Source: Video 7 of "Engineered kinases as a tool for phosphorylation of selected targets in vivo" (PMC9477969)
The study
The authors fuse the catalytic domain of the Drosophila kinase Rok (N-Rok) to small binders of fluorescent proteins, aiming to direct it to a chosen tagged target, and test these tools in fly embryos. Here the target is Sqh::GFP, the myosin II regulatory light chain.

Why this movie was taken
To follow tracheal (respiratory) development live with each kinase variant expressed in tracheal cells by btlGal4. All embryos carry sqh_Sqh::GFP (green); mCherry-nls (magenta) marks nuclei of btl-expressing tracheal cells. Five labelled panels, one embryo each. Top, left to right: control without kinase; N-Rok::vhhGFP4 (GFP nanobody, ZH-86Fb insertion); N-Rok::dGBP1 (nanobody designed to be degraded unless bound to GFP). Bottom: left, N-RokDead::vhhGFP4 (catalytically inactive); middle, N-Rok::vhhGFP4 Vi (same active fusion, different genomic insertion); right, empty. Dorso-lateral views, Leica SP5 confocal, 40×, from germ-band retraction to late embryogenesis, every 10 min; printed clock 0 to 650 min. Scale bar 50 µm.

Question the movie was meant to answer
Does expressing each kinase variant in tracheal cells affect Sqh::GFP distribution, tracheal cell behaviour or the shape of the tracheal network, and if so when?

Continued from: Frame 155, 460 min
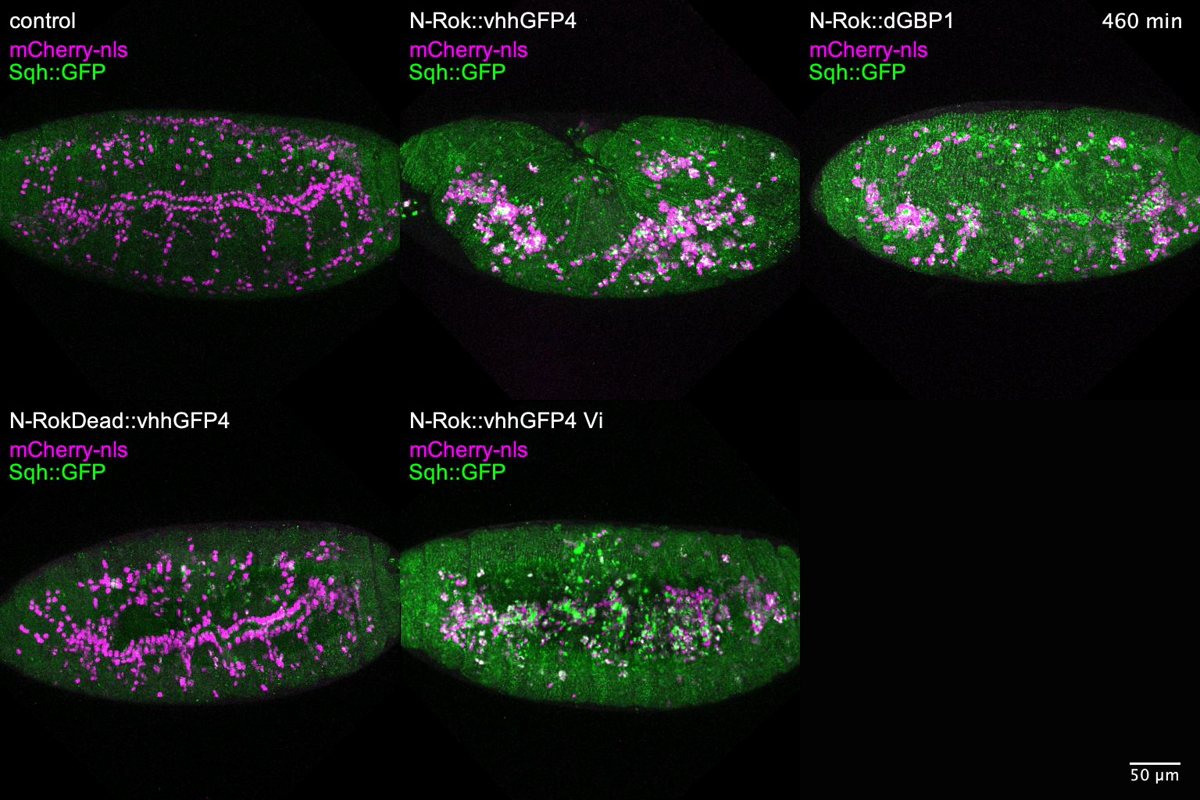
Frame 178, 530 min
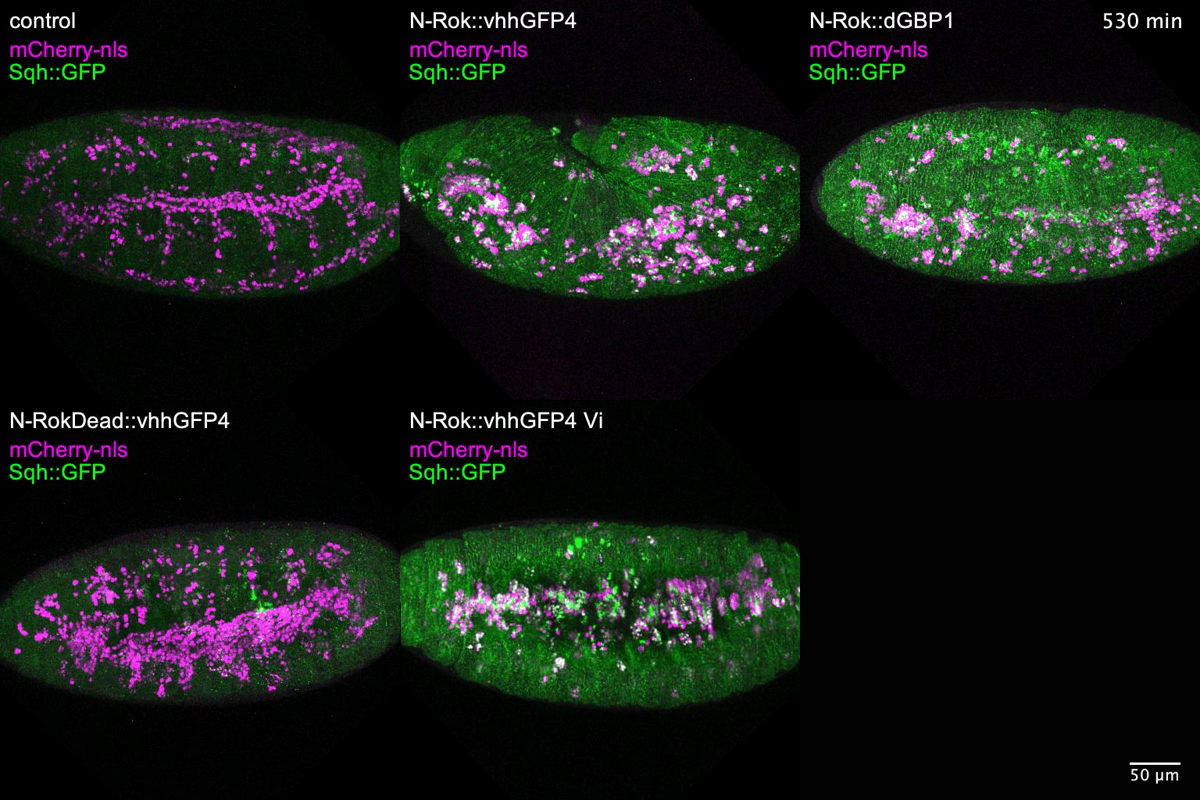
The finished tracheal tubes are now jostled by an increasingly active embryo, while kinase-expressing cells still make no complete network. The dead-kinase trunk spreads to more than twice its resting width at 480-490 min, partly recovers at 500-520 min and spreads as widely again at 530 min. It does not return to two clean rows in this interval, but repeated copies of nuclei stacked dorsoventrally point to muscle movement smearing the image stack rather than a sudden tube defect. The control trunk looks thicker and more ragged by 530 min, yet keeps its branches, perhaps because its movements are beginning too.

N-Rok::vhhGFP4 clumps persist and shift little, so their failure now looks terminal. In the Vi embryo, brightening nuclei crowd around the remaining Sqh::GFP bodies, so most of this myosin belongs to surviving or persisting tracheal cells. The material briefly draws into a narrower, streaked band at 530 min, probably through body movement, and no trunk emerges.

In N-Rok::dGBP1, the nuclei lining the posterior myosin line keep brightening, supporting a partial tube there, while the anterior cells remain massed.

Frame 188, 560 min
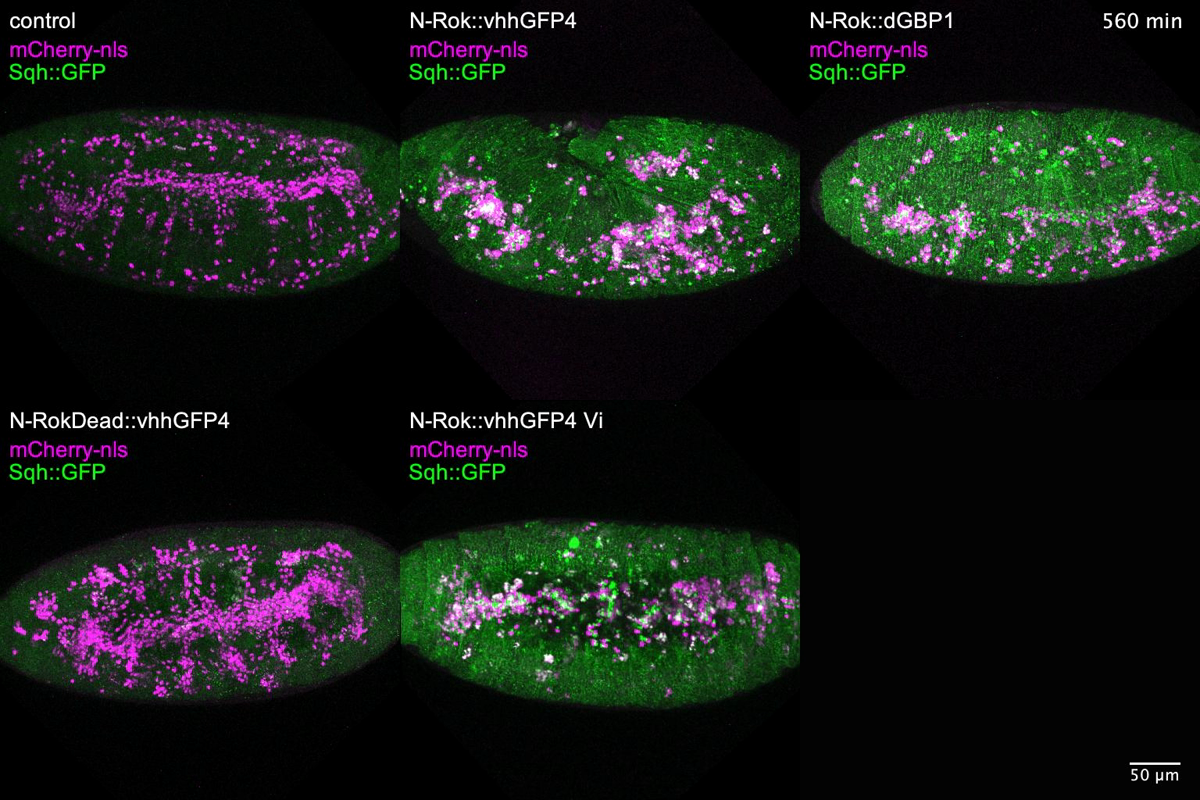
Body movement still displaces intact tracheal tubes without breaking them, while cells with active kinase stay disorganised. The dead-kinase trunk is narrowest at 540 min, widens into several rows at 550 min and spreads further by 560 min. This back-and-forth, with branches still attached, supports muscle twitching over progressive tube damage. The control trunk, ragged at 530 min, now lies straighter and about 10 µm farther dorsally with its fine branches still in register, so the whole network probably shifted as the embryo rolled or flexed.

The Vi band loosens again into nuclei and Sqh::GFP fragments around a dark interior, some nuclei flanking elongated Sqh::GFP cores. Its earlier narrowing therefore reflected movement more than lasting compaction. That movement suggests working muscles, so the severe defect may be largely tracheal.

In N-Rok::vhhGFP4, the body jerks slightly at 540 min and is back in place at 550 min, while the clumps hold their arrangement and the dorsal fold remains. The N-Rok::dGBP1 posterior line keeps its flanking nuclei, so its partial tube is stable, but the anterior mass does not resolve.

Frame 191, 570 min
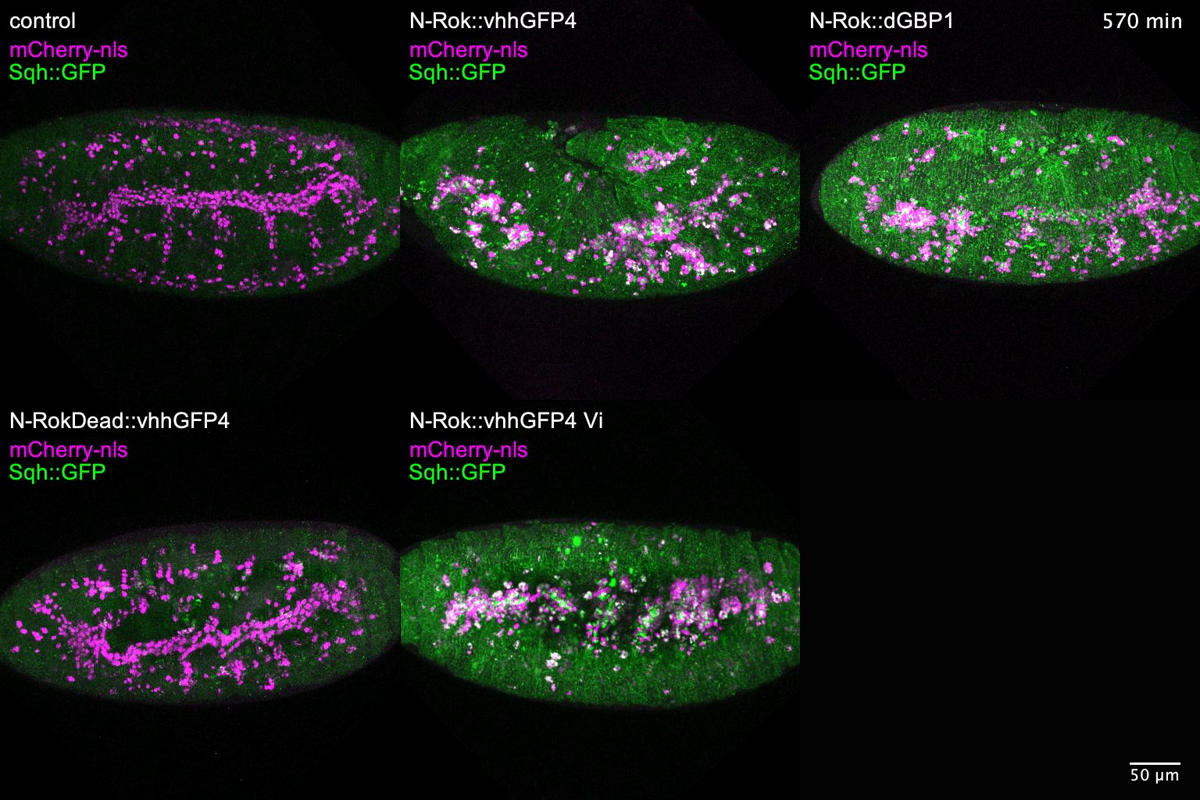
The dead-kinase trachea shows that its tubes came through the movement intact. Within one 10-minute step, the broad spread of nuclei condenses into a slim trunk of closely paired rows, bowed toward the ventral side with segmental branches still attached. Damaged tissue could not rebuild this so fast, so the spreading since 480 min was probably muscle movement smearing the image stack, and the trunk was only bent as the body flexed. The control network also swings back ventrally by about as much as it had risen, and its ventral branches sharpen into single-file nuclei.

Quieter moments bring no such order to cells with active kinase, so their disorder is structural. N-Rok::vhhGFP4 keeps its anterior clumps and a slightly looser posterior mass, beside a dorsal fold that remains a dark cleft. Vi nuclei in the middle segments sit in separate clumps around elongated Sqh::GFP cores, resembling the rosettes of the other active line, with gaps between them and no trunk. N-Rok::dGBP1 barely changes: its anterior clumps and nuclei-lined posterior myosin line both persist, so the partial defect is stable.

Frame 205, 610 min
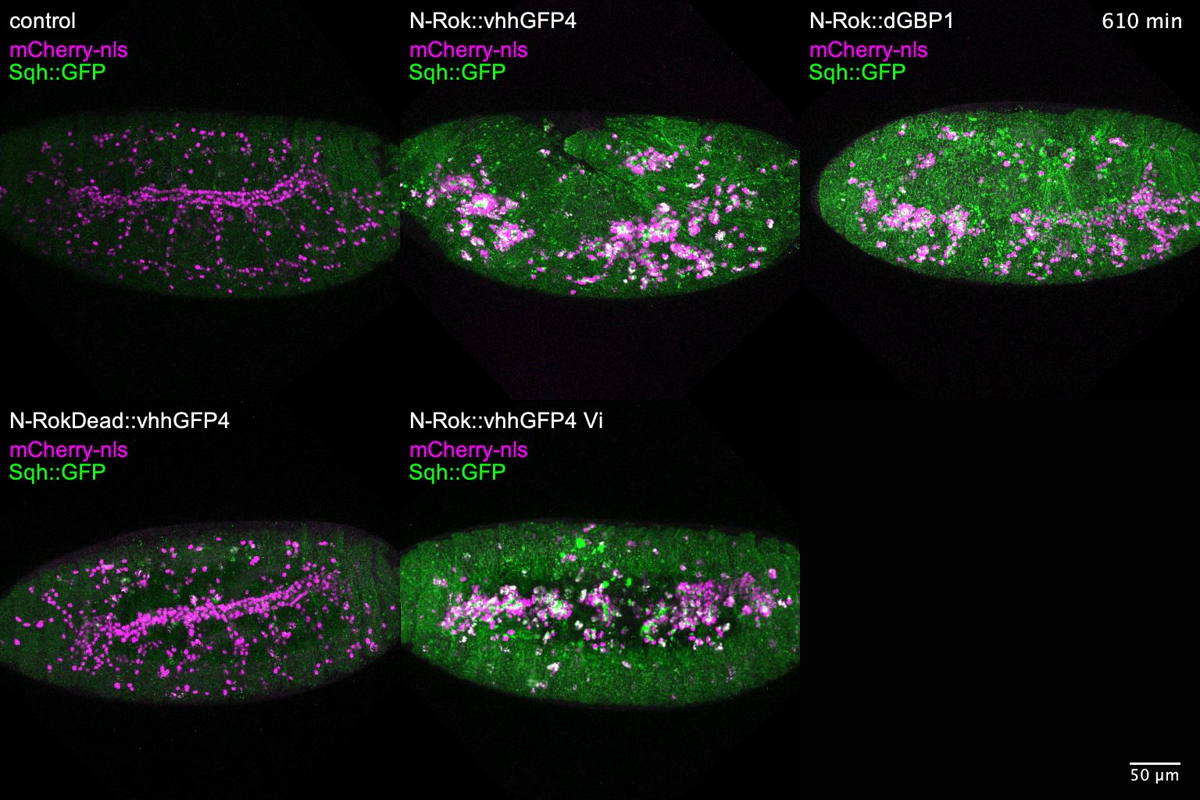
Tracheal tubes without active kinase ride out large body movements and keep their architecture. At 580 min the dead-kinase trunk is still a broad, smeared band and a second dense band appears dorsally; at 590 min no trunk can be picked out among widespread nuclei. At 600 min two dense nuclear bands flank a dark interior, and by 610 min one slim, straight trunk with branches has returned. The paired bands are probably the left and right trunks, briefly exposed as the embryo rolled toward a dorsal view, with the yolk-filled gut between them. Rolling therefore adds to the smearing caused by twitches. The control network slides about 45 µm toward the head at 610 min and the far-side trunk, until now visible along the dorsal edge, leaves view, while the near trunk's narrow rows and single-file branches stay in register. This embryo has thus begun to move strongly too.

Cells with active kinase gain no such order. The N-Rok::vhhGFP4 posterior mass gathers into tighter clumps with Sqh::GFP-rich centres, consistent with continued contractility, though small tilts could contribute. Vi cells stay massed toward the two ends with a sparser middle and no trunk. N-Rok::dGBP1 keeps its anterior mass and posterior nuclear row, so its partial defect remains stable.

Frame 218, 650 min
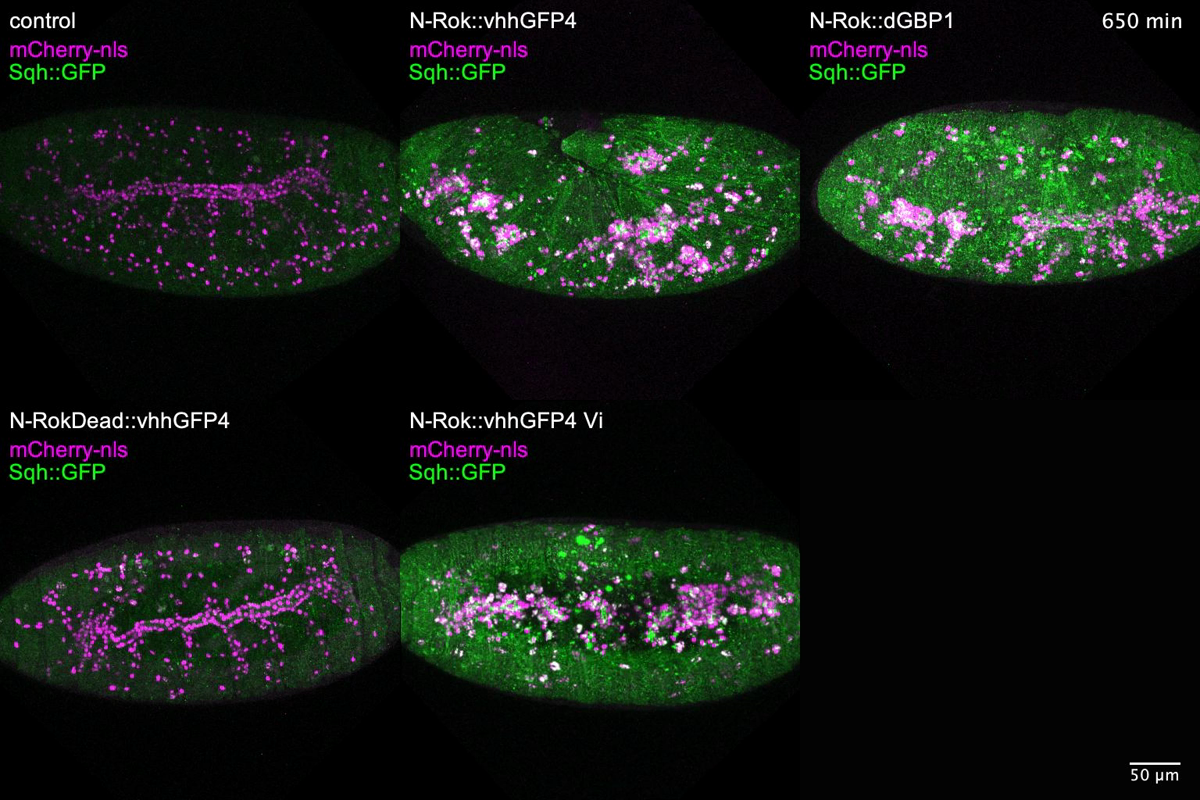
Tracheal cells without active kinase end the movie with an intact network that has survived repeated body movements. The dead-kinase embryo moves once more at 620 min, when its trunk swings ventrally and nuclei crowd anteriorly and along the ventral side. By 630 min the trunk lies nearly straight again, and its paired nuclear rows and segmental branches then keep their layout to 650 min. The control trunk loosens only slightly, keeping its branches.

Active-kinase cells never recover. N-Rok::vhhGFP4 clumps stay separate, with Sqh::GFP fibres still converging on the unresolved fold. Vi cells remain massed at both ends with smaller clumps between, mostly nuclei around Sqh::GFP cores; the few bright Sqh::GFP bodies without mCherry-nls lie under the dorsal midline and are more likely amnioserosa remnants than tracheal debris. In N-Rok::dGBP1, nuclei flank the posterior myosin line more clearly, as in a partial tube, while anterior clumps and the dorsal pucker persist.

Overall, early myosin foci precede failed branching and are absent with the dead kinase, so catalytic activity, probably through excess contractility, best explains the defects, though expression levels are not shown and each condition is one embryo.

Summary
Drosophila tracheal cells invaginate, branch, fuse and shape tubes, using myosin II contractility that Rok normally controls locally. At 0 min, both active vhhGFP4 embryos already hold Sqh::GFP in segmentally repeated foci; a weaker row appears in N-Rok::dGBP1 from about 30 min. From about 90–100 min, mCherry-nls nuclei cluster around the foci in N-Rok::vhhGFP4, confirming their tracheal identity, and by 190–220 min some clusters are rosettes. By 190–210 min, control and dead-kinase cells have formed a trunk with segmental branches, which shifts dorsally during dorsal closure, and by 360 min their trunk nuclei flank a probable tube in paired rows. N-Rok::vhhGFP4 cells remain in islands and disordered masses; Vi myosin fragments by 240 min and its nuclei end in clumps without a trunk. N-Rok::dGBP1 builds a partial posterior tube, with an almost continuous myosin line and faint flanking nuclei by 360 min, but its anterior cells stay massed. Body movements displace the dead-kinase network, mainly from 390 min, and it returns to order by 630–650 min. Active-kinase embryos do not recover. Excess contractility probably prevents cells from rearranging, although tension was not measured.

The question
The movie answers partly: clearly for visible differences and timing, less so for cause. Active kinase alters Sqh::GFP first (0 min for both vhhGFP4 lines, about 30 min for dGBP1). Disturbed cell arrangement is visible from 90–150 min in N-Rok::vhhGFP4; weak mCherry-nls hides its onset in Vi and dGBP1. Network failure is clear by 240 min in N-Rok::vhhGFP4, by 410 min in Vi, and persists at 650 min; dGBP1 is milder. The dead kinase yields a near-control network (240, 650 min), so catalytic activity is implicated. One embryo per condition, no measure of expression or phosphorylation, and unlabelled lumens limit certainty.

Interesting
1. N-Rok::dGBP1 defects are regional: anterior cells mass while posterior cells form a partial tube (360–650 min). Local differences in binder stability, expression or mechanical resistance could explain this. The pattern is clear in this embryo, the cause unknown. Quantify kinase and phospho-Sqh by segment in many embryos.

2. Tissue beyond the trachea is distorted. N-Rok::vhhGFP4 stalls in germ-band retraction, with Sqh::GFP lines converging on a dorsal fold from 60 min, and N-Rok::dGBP1 closes dorsally into a pucker with radiating cables by about 410 min, whereas Vi retracts and closes despite severe tracheal failure. Trachea and epidermis adhere to a common matrix, and disturbing one can deform the other (PMC13260368), but non-tracheal expression or unrelated injury could also explain this. Confidence is low. Score siblings, map expression and laser-cut the fibres.

3. Severity need not follow dose simply. The authors describe Vi as an optimised insertion whose kinase concentration is low enough to spare flies lacking a GFP target, yet its foci at 150 min are larger than those of N-Rok::vhhGFP4 and its trachea fails as badly. Its weak, late mCherry-nls could reflect delayed expression or damaged cells. Confidence is low to moderate. Measure kinase and phospho-Sqh in both lines, and stain for cleaved caspase and adherens junctions.

